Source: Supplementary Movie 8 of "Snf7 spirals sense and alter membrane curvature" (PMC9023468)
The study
The authors use high-speed atomic force microscopy (HS-AFM), which scans a fine tip over a surface to map its height, to study how the yeast ESCRT-III protein Snf7 assembles on artificial membranes on flat, undulated and soft supports.

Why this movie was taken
It is part of setting up the soft support, before Snf7 is added. The support is a layer of PDMS (a silicone rubber) about 10 µm thick, moulded flat against mica and treated with oxygen plasma to make it hydrophilic. Small unilamellar vesicles of DOPC/DOPS (6:4) are added to the imaging chamber. There are no cells and no fluorescent markers; it is a single greyscale panel in which, by the usual AFM convention, brighter means higher. Room temperature; the vesicles were made in 150 mM KCl, 10 mM Tris, pH 7.4. The printed clock runs from 0 to 190 s over 32 frames; whether 0 s is the moment of lipid addition is not stated. Scale bar 200 nm.

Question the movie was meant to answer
What do the lipid vesicles do on the plasma-treated PDMS surface, and how does the surface change over time?

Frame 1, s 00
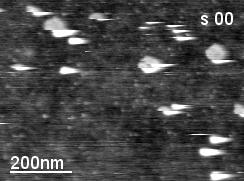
The system is a membrane assembling itself from lipid vesicles on soft rubber. Each DOPC/DOPS vesicle is a closed, water-filled bilayer shell, with negative charge from the PS headgroups. Oxygen plasma gives PDMS hydrophilic, silanol-rich groups. On comparable surfaces, vesicles adsorb and flatten, and rupture when adhesion outweighs the cost of bending and stretching the bilayer; the open patches then spread and merge because their exposed hydrophobic edges are costly. Salt probably helps by screening repulsion between PS and the oxidised surface. The experiment asks whether this yields a continuous bilayer, the substrate Snf7 would later need.

Lipid has already landed, but most of the surface is still bare, finely rough support, presumably PDMS. Tall, compact particles, probably intact vesicles, sit beside a few lower, flat-topped discs about 70 nm across, probably single bilayer patches. Such a disc holds about as much membrane as one 35 nm vesicle, so one rupture could produce it. Several discs adjoin a tall strip along one edge, which could mean the vesicle burst while the tip was crossing it, or that a second vesicle is attached. The tapered tails are the tip failing to track steep particles, so they are not membrane tubes.

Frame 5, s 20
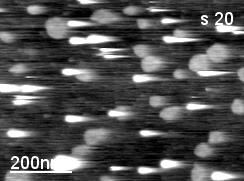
Vesicle delivery is now outrunning membrane spreading: new tall vesicles keep arriving from solution, including on the lower left support, which stayed bare until about 15 s. Some ruptured early. Two tall vesicles at lower right became flat discs within about 10 s, while others near the upper left stayed tall through five scans, so adhesion alone does not burst every vesicle promptly.

The tall strips at disc edges fit rupture during a scan. They lie mostly on the same side, the flat disc beside them was usually not there one scan earlier, and the strip itself has usually gone by the next image. A second attached vesicle would not give that sequence. In most of these cases the site was bare in the scan before, so the vesicle had just landed; the tip may be triggering some of these bursts.

A few patches have grown where tall lipid adjoined them, probably by absorbing it. Otherwise the discs stay rounded and in place, as expected if edge tension minimises exposed rim. Some neighbours look in contact but keep distinct outlines; the smeared trailing edge of each disc could hide a thin bare gap there. Much of the rubber remains uncovered.

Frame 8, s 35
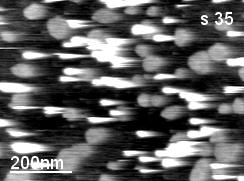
Vesicle delivery still exceeds rupture, but flat membrane is now growing by taking in neighbouring lipid. At lower left, the large vesicle tall at 20 s flattens by 30 s, and its membrane joins the small disc beside it into one broad patch with no visible seam, the clearest merger so far. Edge tension would drive this, because fusion shortens the exposed rim. Other discs that look in contact keep distinct outlines, so either a thin gap separates them or contact alone does not make them merge promptly.

At lower right, on support that was bare at 20 s, a vesicle is caught half flat and half tall at 25 s and is a disc about 80 nm wide by 30 s. It landed and burst within one or two scans, supporting rupture during the scan. However, several tall particles beside discs persist through all four scans; those are probably separate docked vesicles, so my earlier reading does not cover every case.

Isolated vesicles also survive in place, suggesting firm adhesion. The dense clusters probably grow as new vesicles land beside them. Bare support remains between patches.

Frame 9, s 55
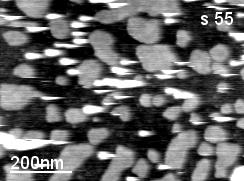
During the 20 s that the movie skips, rupture has caught up with delivery, so lipid stored in tall vesicles is being converted into flat membrane. Tall lipid has fallen from about 12% to 7–8% of the field, although shorter tracking tails account for part of that, while flat membrane has risen from roughly a quarter to two fifths. The big vesicle cluster left of centre at 35 s has largely given way to two broad flat patches, and the one at lower right to a single elongated patch; a broad patch also fills the upper edge where tall lipid lay. How each burst is not seen. The new patches have much the same height as the older discs, which fits single bilayers. Crowding may promote this collapse, since the exposed rim of one patch can destabilise a vesicle touching it. Disc edges are also sharper, so the tip is probably tracking better; if that means more force, it may be bursting vesicles too.

Two neighbouring discs near the upper centre have been replaced by one larger patch, probably by merging with added lipid. Others lie edge to edge without fusing, and several new patches are elongated or angular. Edge tension is therefore not rounding them quickly, probably because adhesion pins the membrane. New tall vesicles have landed elsewhere, so delivery continues, and bare support remains.

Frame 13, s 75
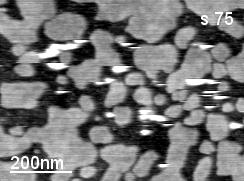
The membrane is now growing mainly by linking patches, and tall lipid has become much scarcer, falling from about 7% to 3% of the field. The clearest case is at lower left: separate discs and a broad patch, still divided by bare support at 60 s, are one branched sheet by 65 s. Simple edge contact would not fill those gaps, so a vesicle probably landed and burst there between scans, its lipid bridging several rims at once. The tall vesicle on that sheet's left then shrinks and is gone by 75 s, as flat membrane spreads into its place.

A large disc joins the upper sheet by 70 s, and the elongated patch near upper centre joins its lower neighbour by 75 s. After fusion, the lower-left sheet partly fills its deepest notch but stays angular, so the rim relaxes only partially, consistent with pinning.

Many small discs remain separate. Sharper tracking shows thin bare gaps between many of them, so these neighbours have failed to fuse because their rims do not meet, and not because membranes in contact resist merging.

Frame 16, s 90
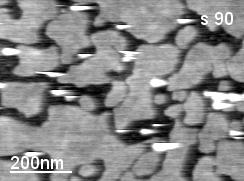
The patches are joining into a connected membrane, and bursting vesicles supply the lipid that bridges them. At the centre, a tall vesicle cluster beside three discs at 75 s is gone by 80 s, replaced by one sheet covering the discs and the bare support between them. That makes my vesicle-bridging explanation more direct, since here the donor lipid was visible beforehand. By 85 s this sheet has fused with the large patch above, and their neck is wider by 90 s, as expected if edge tension pulls the rim shorter.

The lower-left sheet grows in one scan, between 80 and 85 s, taking in a disc and a broader patch. Tall lipid at its edge probably contributed, perhaps with vesicles that landed between scans.

Narrow gaps alone do not trigger fusion: an elongated disc beside the central sheet stays separate, as do discs almost enclosed by the lower sheet. Adhesion probably pins their rims, and PS repulsion may add a barrier. Some tall vesicles still persist on the remaining bare support.

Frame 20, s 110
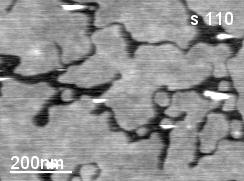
Fusion now dominates: separate patches have joined into broad sheets, and bare support is reduced mainly to channels and pockets. The elongated disc I described as separate from the central sheet is joined at one end by 95 s, and the remaining cleft is gone by 100 s. Rim pinning therefore delays fusion rather than preventing it, and once a neck forms, edge tension probably zips the seam shut.

The central sheet then joins its right neighbour by 100 s and its left neighbour by 110 s, when three upper-left patches also merge. Wide gaps fill within a single scan, so added lipid probably contributes, with some vesicles bursting unseen between scans. Below the centre, a vesicle that had stood tall in the same place since at least 20 s becomes a flat disc by 100 s. It had survived about 75 s of repeated scanning, so tip contact alone need not burst a docked vesicle. Its disc is only about 30 nm wide, which suggests a small vesicle; small size probably protected it, because the adhesion gained over a small contact area pays for less bending. The sheet spreads toward this disc after tall lipid appears there at 105 s.

Even so, a nearly enclosed round disc keeps its rim from 95 to 110 s, so proximity still does not guarantee prompt fusion.

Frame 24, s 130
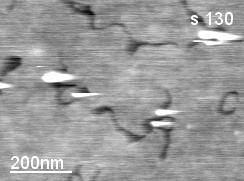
The membrane is now close to continuous: most of the separate sheets have become one, and bare support survives only as pockets, thin seams and a channel that still appears to cut off a corner patch at upper right. The nearly enclosed round disc I described as resisting fusion has joined by 115 s, leaving an arc-shaped cleft, so its rim only delayed fusion.

Two closing routes are visible. The blunt side channel at lower left narrows and is gone by 125 s with no tall vesicle beside it, so lipid probably flowed in through the connected, fluid bilayer. It leaves a small disc, in that channel since 95 s, still ringed by a cleft. The main left channel also retreats from its closed right end, by roughly 60 nm between 120 and 125 s, as edge tension would drive. At lower centre, by contrast, a tall vesicle at a channel edge at 125 s is gone by 130 s, and there the channel has thinned and a small disc has merged, consistent with rupture supplying lipid.

Tall vesicles now appear almost only at remaining gaps, suggesting that intact PS-containing bilayer binds them poorly. The seams' fading may partly reflect the tip no longer reaching their floor.

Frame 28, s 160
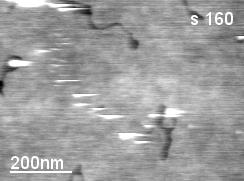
The membrane is sealing its last defects, and the final gaps close piecemeal. Across the clock's jump from 130 to 145 s, the C-shaped cleft at right disappears, and the seam running from the upper-centre gap zips up, leaving a rounded pocket. The arc-shaped cleft also retreats to a short stub. Edge tension would drive this shortening and rounding, with lipid flowing in from the sheet.

Left of centre, the small disc that had lain in the left channel since 95 s is still ringed by bare support at 145 s, slightly larger than before, with a tall vesicle at the edge of its ring. The vesicle shrinks by 150 s, and by 155 s both it and the ring are gone except for a tiny pit, consistent with rupture lipid filling the gap.

The corner patch at upper right joins last. Its channel still runs unbroken to the right edge at 145 s, fills with tall streaks at 150–155 s, and by 160 s only a stub by the upper edge is left. The long winding channel also vanishes between 155 and 160 s. Brief tall streaks follow much of its path, so lipid may have been delivered to both channels, though the streaks could be loose vesicles moving or dragged during the scan. Tracking is blurrier, but the similarly thin upper seam remains visible, favouring real closure. The T-shaped gap beside its enclosed disc persists.

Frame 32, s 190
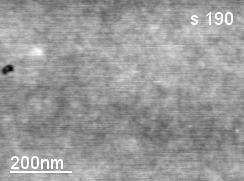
The bilayer has now sealed almost completely, leaving one pit about 40 nm long. By 170 s the thin upper seam and its rounded pocket are gone. No tall vesicle lies on them in that image, so lipid may have flowed in through the sheet, but the clock skips 10 s and tall lipid lay along the seam at 155 s. A short remnant of the upper gap survives at 170 s beside a large vesicle at the upper left edge.

Across the next jump, from 170 to 180 s, that remnant and its vesicle, the stub at upper right, a small gap at the lower edge and the T-shaped gap all vanish. Tall streaks sat across the T-shaped gap at 170 s, so rupture could have supplied lipid there, although vesicles may also have detached. No tall lipid lay at the lower gap, where flow through the sheet is more likely.

The left gap closes more slowly. Its vesicle shrinks and is gone by 185 s, then the remaining slit rounds into the pit, as edge tension would drive.

The winding channel stays closed while that pit is resolved sharply and small fixed bumps hold their positions, confirming real closure. No tall vesicles remain by 190 s, consistent with assembly limiting itself once adhesive rubber and exposed rims are covered. The result is a nearly continuous membrane, probably a single bilayer, suitable for adding Snf7. Height images do not test its fluidity, though in other work lipids diffuse about as fast on plasma-oxidised PDMS as on glass (PMC10413950).

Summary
DOPC/DOPS vesicles are closed bilayer shells that adhere to plasma-treated PDMS, rupture and spread. At 0 s a few tall vesicles and isolated discs about 70 nm across sit on mostly bare rubber; lipid of either kind covers about 9% of the field. By 20–35 s arrival outpaces rupture, so intact vesicles crowd between the discs and cover reaches about 40%. Rupture catches up somewhere between 35 and 55 s, which the movie skips, and by 75 s tall vesicles are much scarcer. Patches then link into sheets, partly where vesicle lipid bridges several rims (65 s, 80 s). By 110 s about 85% is covered and bare support is reduced to channels and pockets, and by 130 s to seams, pockets and a channel round one corner patch, which joins by 160 s. Some gaps close beside vanishing vesicles. Others close with no vesicle nearby, probably by lipid flowing in from the sheet. At 190 s one pit about 40 nm long remains and no tall vesicles are visible. Adhesion probably drives rupture and spreading and may also pin rims, while edge tension favours fusion and gap closure.

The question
The vesicles adsorb, many flatten into discs, and the discs grow and fuse until the rubber is almost fully covered by a flat layer. The movie answers this clearly for the scanned area: 0 and 35 s show adsorption and disc formation, 90 s the merging sheets, 130 s the last seams, and 190 s the nearly sealed surface. Mechanism is answered only partly. Many ruptures fall between scans or in the skipped intervals (35–55, 130–145, 160–180 s), and the tip may trigger some, so the rates may not apply to undisturbed rubber. Uniform patch height suggests a single bilayer, but no height values are given, and fluidity is not tested here; in other work lipids on plasma-oxidised PDMS diffuse about as fast as on glass (PMC10413950). Another movie of this study shows Snf7 spirals on a PDMS-supported bilayer, so such membranes do serve their purpose.

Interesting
1. Vesicle lifetimes varied widely. In the first 30 s, most vesicles caught bursting during a scan sat where the support had been bare one scan earlier, so they burst soon after landing. Others lasted: one stayed tall from at least 20 s to 95 s and then left a disc only about 30 nm wide. Vesicle size, local adhesion or tip force could explain this. I am confident of the variation but not its cause. Sizing vesicles beforehand, varying force and scan interval, and then imaging a previously unscanned area would separate size from tip effects.

2. Discs almost enclosed by membrane kept their rims for tens of seconds before fusing. One held out from 95 to 110 s, and another, in the left channel from 95 s, was still ringed at 150 s. Thin bare gaps separate many such neighbours, so the delay may lie in bringing rims together. Adhesive pinning or PS repulsion could cause it. I am confident of the delay, less so of the barrier. Comparing PS fractions and salt concentrations would test repulsion; varying plasma dose would test adhesion.

3. Tall vesicles were seen mainly at gaps by 130 s and were absent by 190 s, suggesting that assembly limits itself. I am moderately sure, because depletion of vesicles or sweeping by the tip could look the same. Adding fresh labelled vesicles to the finished bilayer and counting those bound, without scanning, would separate these.

